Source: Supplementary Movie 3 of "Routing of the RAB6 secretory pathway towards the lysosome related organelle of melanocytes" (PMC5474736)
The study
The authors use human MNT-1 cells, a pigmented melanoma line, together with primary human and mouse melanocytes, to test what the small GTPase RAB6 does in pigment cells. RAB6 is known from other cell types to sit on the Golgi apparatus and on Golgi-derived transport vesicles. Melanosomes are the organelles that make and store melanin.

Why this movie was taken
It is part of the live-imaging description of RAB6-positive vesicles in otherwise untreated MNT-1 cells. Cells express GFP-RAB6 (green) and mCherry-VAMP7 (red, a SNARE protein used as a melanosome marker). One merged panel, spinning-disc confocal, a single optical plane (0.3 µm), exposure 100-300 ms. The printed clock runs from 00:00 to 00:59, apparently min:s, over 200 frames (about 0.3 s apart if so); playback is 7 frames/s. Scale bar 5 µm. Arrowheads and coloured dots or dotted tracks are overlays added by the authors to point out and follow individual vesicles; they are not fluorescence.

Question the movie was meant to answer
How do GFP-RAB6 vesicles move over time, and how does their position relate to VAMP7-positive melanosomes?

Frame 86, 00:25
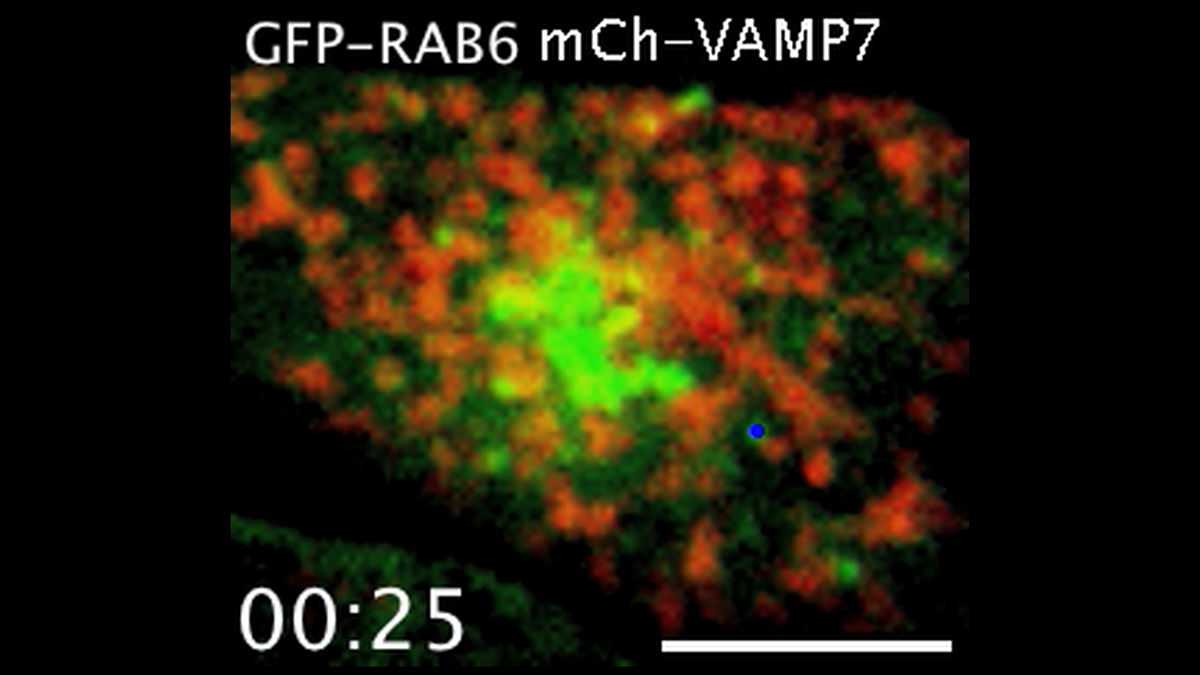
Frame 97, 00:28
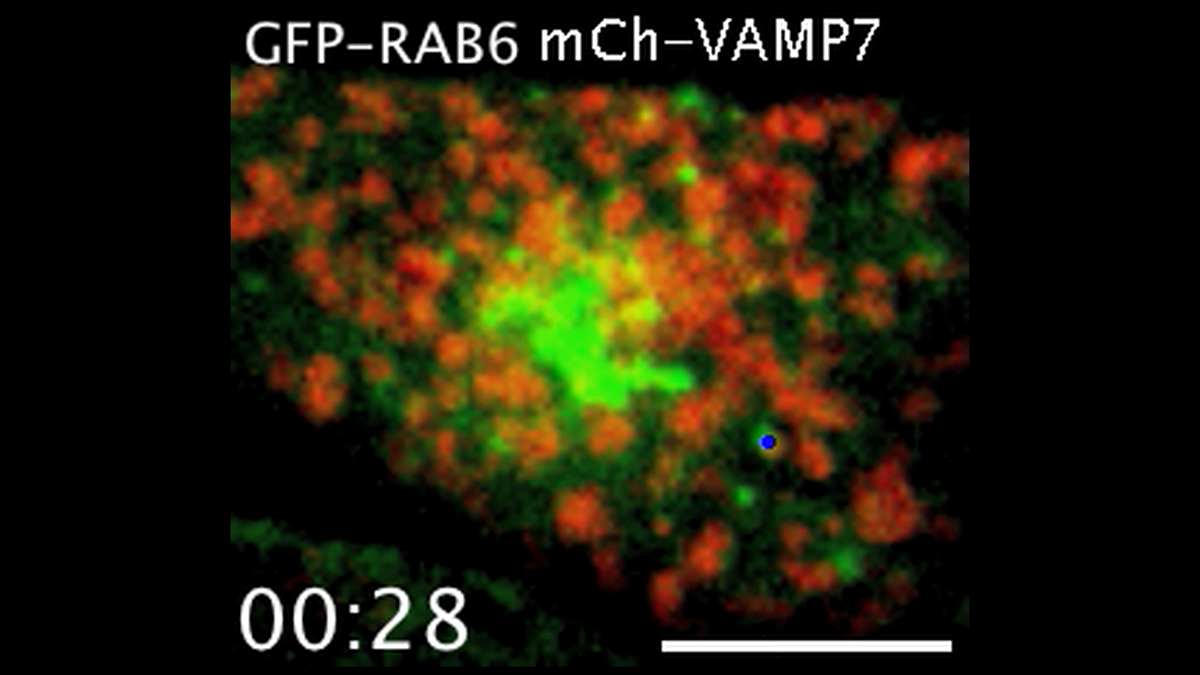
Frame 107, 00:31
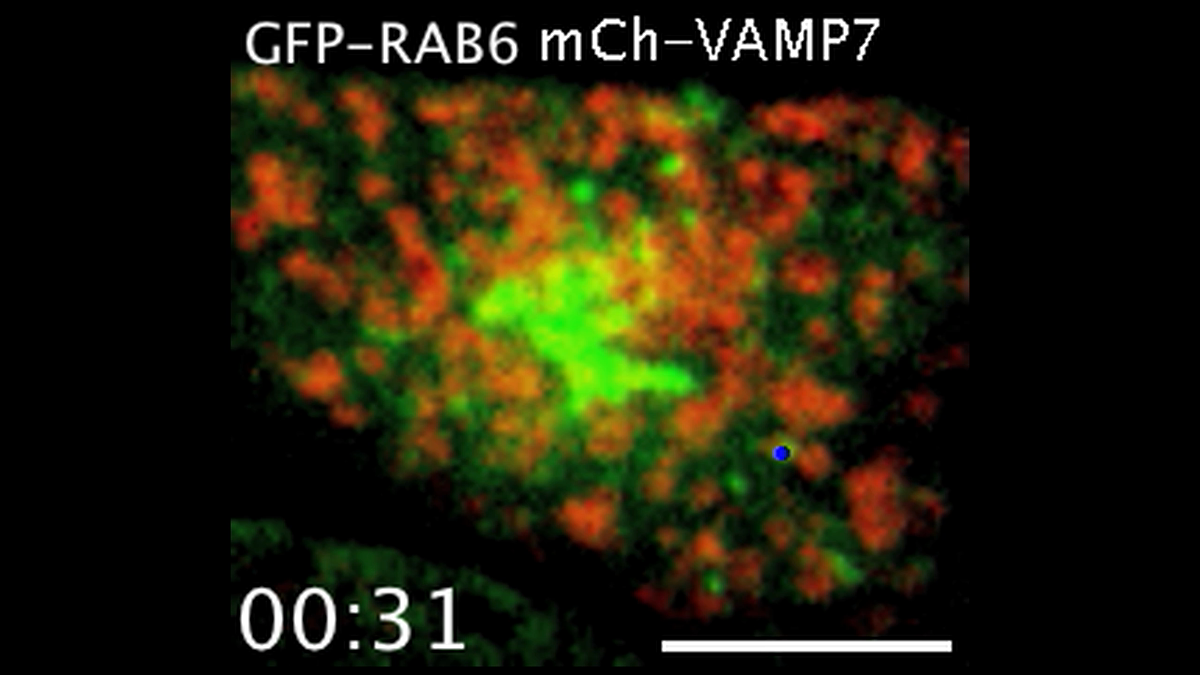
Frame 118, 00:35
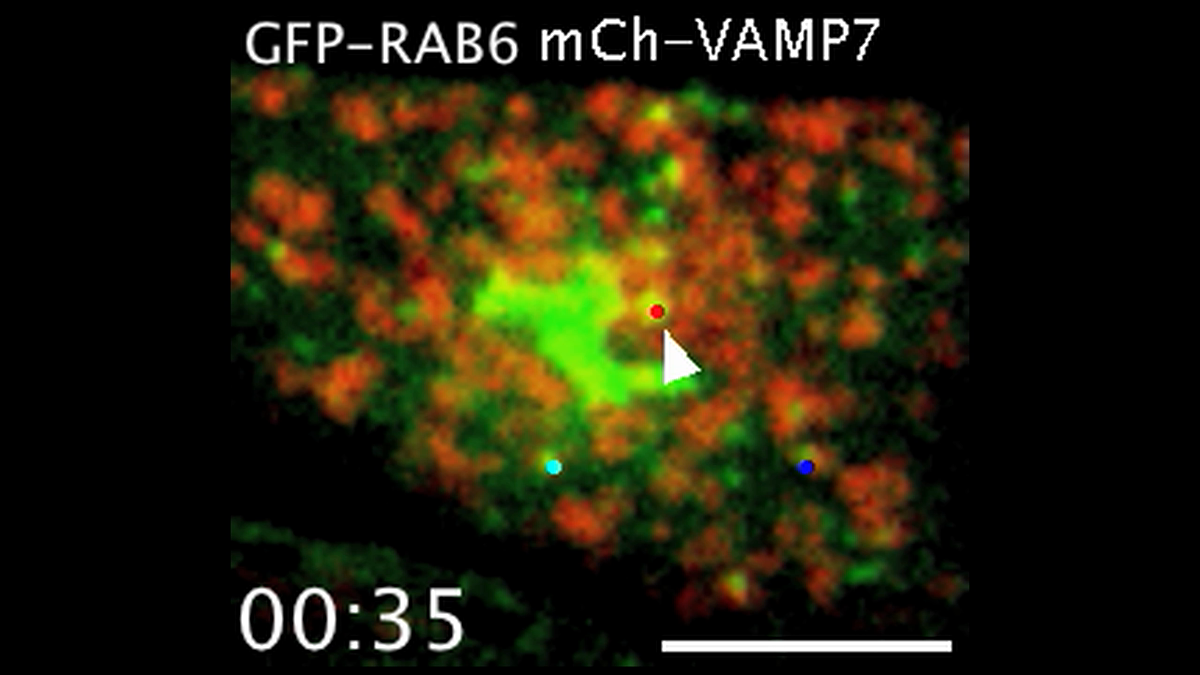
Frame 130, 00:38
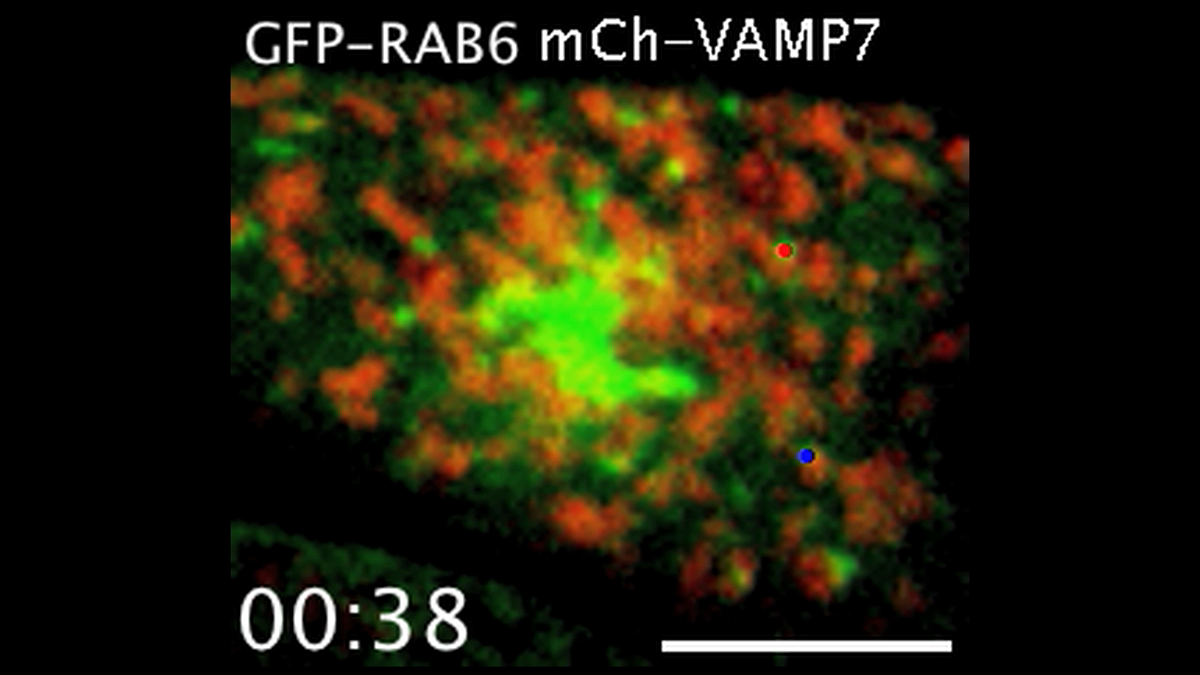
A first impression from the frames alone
A nearly stationary VAMP7 cluster receives RAB6 membrane repeatedly, suggesting a reception hub. Seen: one VAMP7 cluster with a darker core stays within roughly half a micrometre for most of the movie while its neighbours rearrange. A RAB6 spot occupies its Golgi-facing side in about frames 80-107. Another then sits for about 7 s (frames 120-143) in a notch between the hub and a small VAMP7 organelle. Inference: some melanosomes may be preferred acceptors because they are anchored, mature or rich in tethers. Nearness to the Golgi alone would also raise visits.

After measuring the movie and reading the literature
A still dark body, not a delivery hub
In one pigment cell filmed for one minute, one dark body keeps its place, but Golgi-derived RAB6 vesicles do not touch it more often than they visit other places equally far from the Golgi.

The test that matters for a reception hub came out against it, in one cell and one movie. Other needed tests (visits per segmented organelle over many minutes, pigment or stage markers, another cell) could not be run.

RAB6 vesicles carry material from the Golgi, and in pigment cells some stop beside melanosomes. The first reader saw one VAMP7 cluster with a dark centre that stayed put and seemed to receive RAB6 repeatedly.

The stillness is half right. The dark centre, about 1 µm wide, excludes GFP and has dim VAMP7. It stays within 0.17 µm of its median position in 90% of frames, while 22-28 other dark spots typically move about 0.8 µm. The VAMP7 around it is ordinary: in red, 15-19 of 38-44 structures were stiller, and local persistence was only slightly above the cell's middle. What the body is cannot be told.

The receiving part is not supported. Against 520 overlapping places at the same Golgi distance, the body has 2 RAB6 visits within 0.8 µm (median 4), 7 within 1.0 µm (median 6) and 16 within 1.3 µm (median 10), the last in the upper tail. Bright spots are scarce at the rim and enriched further out, though the faintest spots are not depleted. The excess includes a notch beside a smaller VAMP7 organelle, occupied in 70% of frames.

The two cited events also read differently. One spot touches the lower rim in about frames 88-103. The notch was already occupied, by one RAB6 structure in frames 2-64 and by another spot just before the vesicle marked by the authors came. Their dot moves away from frame 151, while bright green remains, so which structure left is uncertain. Their red and green dots were not masked in my detector, which weakens counts in frames 114-158 but not the early notch signal.

The source paper already states that RAB6 vesicles meet melanosomes in sequence, pause near them for about 5 s, and touch without being consumed. Fig. 3b, Movie 5 and Supplementary Table 1 show or count this. I did not open the kymograph in Supplementary Fig. 3a. Preferred RAB6/ELKS sites are known at the plasma membrane and at synapses. What is left as new is one still dark body.

Best reading, inferred: a slow, bulky body lies near a place where RAB6 lingers. Why RAB6 lingers there, on which organelle, and whether anything fuses are untested.

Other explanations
1. Preferred acceptor or reception hub (about 7%). For: still core, one rim contact of about 5 s, 16 visits within 1.3 µm against a median of 10. Against: 2 against 4 at 0.8 µm, 7 against 6 at 1.0 µm; resident spots lie outside the rim.
2. The smaller VAMP7 organelle near x 795, y 270 is the docking partner (about 35% for part of the notch residence; compatible with the best explanation). For: notch spots abut it. Against: the red line profiles differ between periods; the organelle rearranges.
3. The notch signal is partly a static RAB6 membrane, such as a Golgi or endosomal fragment (about 30%; compatible). For: one track over frames 2-64, about 19 s against the paper's mean pause of 5.4 s. Against: later spots come and go. No Golgi marker.
4. Display or overlay artefact (about 7%). For: red and green dots were not masked in the detector. Against: no splice or jump; the void and the notch spot are visible from frames 1-6, before any dot lies there.
5. Pigment absorbing fluorescence in the core: cannot be judged without brightfield.

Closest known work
Nearest: PMC5474736 (source, opened). Same: RAB6 vesicles pause and dock beside VAMP7 organelles. Differs: does not ask whether one organelle is preferred. Left as new after this: only the still dark body, n = 1, of unknown identity.
PMC6605799 (opened in passages): RAB6/ELKS-dependent secretion at hotspots near focal adhesions, not all of which are active. Same idea of preferred sites; at the plasma membrane.
PMC7360120 (opened in passages): stationary ELKS1 captures mobile Rab6 cargo at synapses. Same idea of an anchored acceptor; in neurons.
PMC10267580, PMC5665954, PMC4582192: not opened, abstracts only; ELKS-Rab6B structure, RAB6 exit hotspots at the Golgi, recycling-endosome route to melanosomes.

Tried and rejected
An unconstrained green-minimum search jumped to other voids; replaced by a local tracker with controls, whose limited step and 5-frame averaging favour stillness equally in the controls. Red tracking did not support a still VAMP7 ring. The low-threshold track over frames 1-146 probably links several spots and was not used as a dwell time. A first Movie 5 crop missed the circled melanosome; redone. Not done: masking of red and green dots, visits per segmented organelle, visit counts in other movies, viewing of movie s7 and of Supplementary Fig. 3a.

